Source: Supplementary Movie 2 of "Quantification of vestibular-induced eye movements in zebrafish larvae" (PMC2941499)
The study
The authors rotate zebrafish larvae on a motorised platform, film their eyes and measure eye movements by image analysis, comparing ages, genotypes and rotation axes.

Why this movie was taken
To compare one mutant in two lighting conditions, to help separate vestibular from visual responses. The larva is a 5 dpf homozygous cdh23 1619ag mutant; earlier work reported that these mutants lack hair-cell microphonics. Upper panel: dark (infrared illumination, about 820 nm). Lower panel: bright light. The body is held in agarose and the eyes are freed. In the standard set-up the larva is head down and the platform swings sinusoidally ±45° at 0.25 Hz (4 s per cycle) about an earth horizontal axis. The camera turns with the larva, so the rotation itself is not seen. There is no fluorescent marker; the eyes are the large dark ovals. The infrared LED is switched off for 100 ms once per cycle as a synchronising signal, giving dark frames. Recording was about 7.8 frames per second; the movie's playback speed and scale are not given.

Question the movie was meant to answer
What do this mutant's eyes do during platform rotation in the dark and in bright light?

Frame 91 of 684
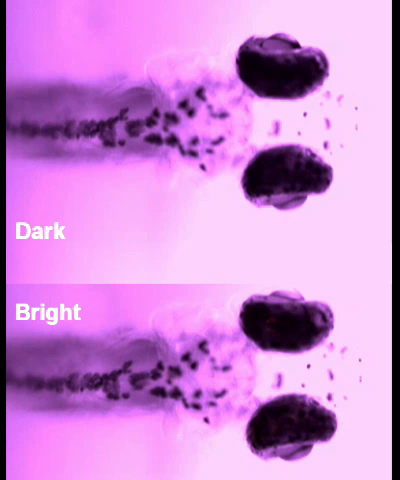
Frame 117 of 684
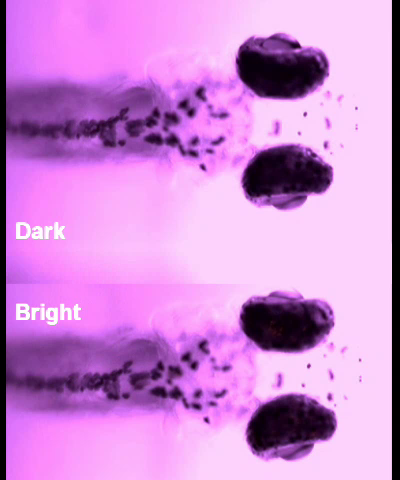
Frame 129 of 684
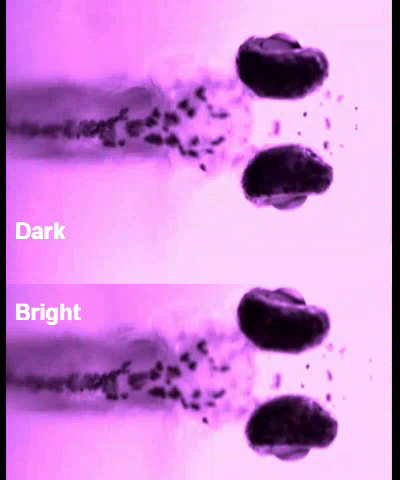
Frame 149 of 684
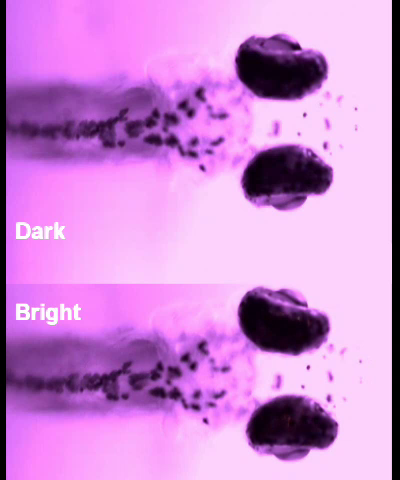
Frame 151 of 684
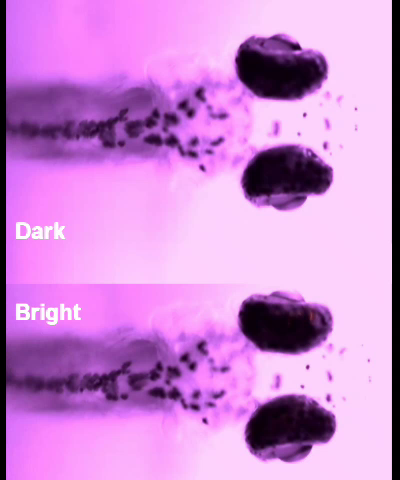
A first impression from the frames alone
Snout or jaw movement accompanies every large saccade, including the only one in the dark. Seen: the foremost pigment spots shift forward and fade near 20, 128, 150, 210, 261, 565-573 and 621-629 in light, and near 508 in the dark, all at large conjugate saccades. They settle in about 0.3-1 s while the eyes keep their own time course. The brain melanophores do not rotate. Inference: a brainstem burst may recruit jaw or mouth motor neurons with the extraocular pools, or a wider attempted movement (for example a suppressed swim or body twitch) may include both. Passive pull of the moving eyes on snout skin is possible, but the spots settle while the eyes stay at the new angle. The background does not mention this coupling.

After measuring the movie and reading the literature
Mouth gapes and head pulls back with saccades
In one balance-mutant zebrafish larva, all eight large fast eye movements (seven in light, one in the dark) came with a gape-like movement at the snout tip and a brief backward pull of the head, but at least two gape-like bouts came with no large fast eye movement.

What cannot be tested comes first: the movie has 7.8 recorded images per second, a dorsal view, no tail, and one mutant larva. It cannot order jaw, head and eye, nor show a neural cause.

What is seen is clear. The foremost snout spots leap forward and fade when both eyes jump. This holds for 8 of 8 large conjugate saccades: 7 of 7 in light, 1 of 1 in the dark. With spot onsets found automatically, none of 640 time shifts gives 7 matches; the best gives 4. Shifting by whole platform cycles gives 0-4, so a common stimulus phase is not enough.

Two things refine the observation. The spots often alternate forward and back within a bout while gaze holds. And the head is not still: at 8 of 8 large saccades it slides tailward by 0.9-2.8 pixels, nearly as a rigid block, while the trunk behind hardly moves. The natural reading, inferred from above, is a lower jaw dropping and a head being pulled back.

The reverse rule fails. Of 11 bright onsets, 7 have a large saccade; two others are repeats within a bout, and two (405, 501) are bouts with no large saccade but the same head pull-back. Another bout starts hidden at a sync gap. Three jumps of only 2-3 degrees had no onset. So large saccades imply the bout, but the bout does not require one. This, the reversals and the opposite head motion argue against passive pull by the eyes, and against a strict saccade-drives-jaw scheme.

In the wild-type movie, 4 of 5 eye jumps leave the head in place, although an injected shift of expected size is recovered. At the fifth a single-sample dip of 0.35 pixel appears in one region but not behind it or at the snout tip. The wild-type jaw cannot be judged, and light and genotype differ, so no genotype claim follows.

Known biology covers much of this. Larval conjugate saccades usually come with swim bouts (PMC7618497), and mounted larvae gape in clusters (PMC8265374). A struggle or swim attempt, or a gape cluster, would each produce this movie; no trunk thrash was seen. What is left as new is the combination of saccade, gape and head retraction. The source paper plots only the eyes; its Figure 6A calls what is probably this dark event an eye twitch. Its Figures 2-7 show no jaw or head signal. The deciding test is a high-speed side view with tail visible, in mutants and siblings, in light and dark.

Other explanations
The first three and the last are forms or causes of the coincidence.
1. Attempted swim or struggle that includes gape and saccade (0.42). For: conjugate saccades usually come with swim bouts (PMC7618497); head retracts. Against: no trunk thrash or blur, but trunk is embedded and tail out of frame.
2. Clustered spontaneous or low-oxygen gaping that carries or triggers saccades (0.28). For: clustered gapes at 5-9 dpf (PMC8265374); bouts at 405 and 501 without a large jump. Against: 7 of 7 jump match (0 of 640 shifts); only one bout in the dark.
3. Platform phase driving both separately (0.12). For: bout onsets fall at phase 8-46 or 90 of 119.5 frames. Against: whole-cycle shifts match 0-4 of 7; the dark pair occurs once in about six cycles.
4. Passive pull by the eyes (0.06). Against: 2 bouts without a large jump, reversals during fixation, WT head still at 4 of 5 jumps and only a local one-sample dip at the fifth.
5. Compression or sync artefact (0.03). Against: displaced spots are sharp, head shift is rigid.
6. Dedicated saccade-to-jaw brainstem drive, the reader's narrow idea (0.09). Not tested; the bouts without a large saccade speak against a strict form.

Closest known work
Nearest: PMC7618497 (opened by keyword). Conjugate saccades in tethered and free zebrafish larvae are usually accompanied by a near-simultaneous swim bout; those >20 deg rarely are. Same: saccade inside a wider motor bout. Left as new: snout-tip (probable jaw) cycles and head retraction at 8 of 8 large saccades in one larva; jaw, mouth, buccal, hyoid and trigeminal do not occur in that paper.
PMC8265374 (opened by keyword): 5-9 dpf larvae gape, about 0.8 Hz mean at 5 dpf, sometimes in clusters of fewer than 10. Same: repeated gaping in mounted larvae. Differs: side view; the saccade and eye-movement keywords found no eye recording.
PMC3441156 (opened by keyword): optokinetic response normal in other cdh23 alleles; saccades filtered out, no jaw passage found.
PMC8747496 (not opened; search only): attempted head movements with saccades in head-fixed mice.
PMC11499938 (not opened; search only): saccades often accompany pivoting in larvae.

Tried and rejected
Passive eye pull (2 bouts without a large jump, reversals, opposite head motion). Artefact (sharp displaced spots). Platform sag: smooth 4 s drift of up to about 0.9 px, no spot jump. Trunk thrash: not detected. Shared platform phase: only 0-4 of 7 matches. WT head retraction: absent at 4 of 5 jumps, ambiguous single sample at 1. WT jaw: inconclusive. Scripts in checks failed and were rerun as 8 and 17.

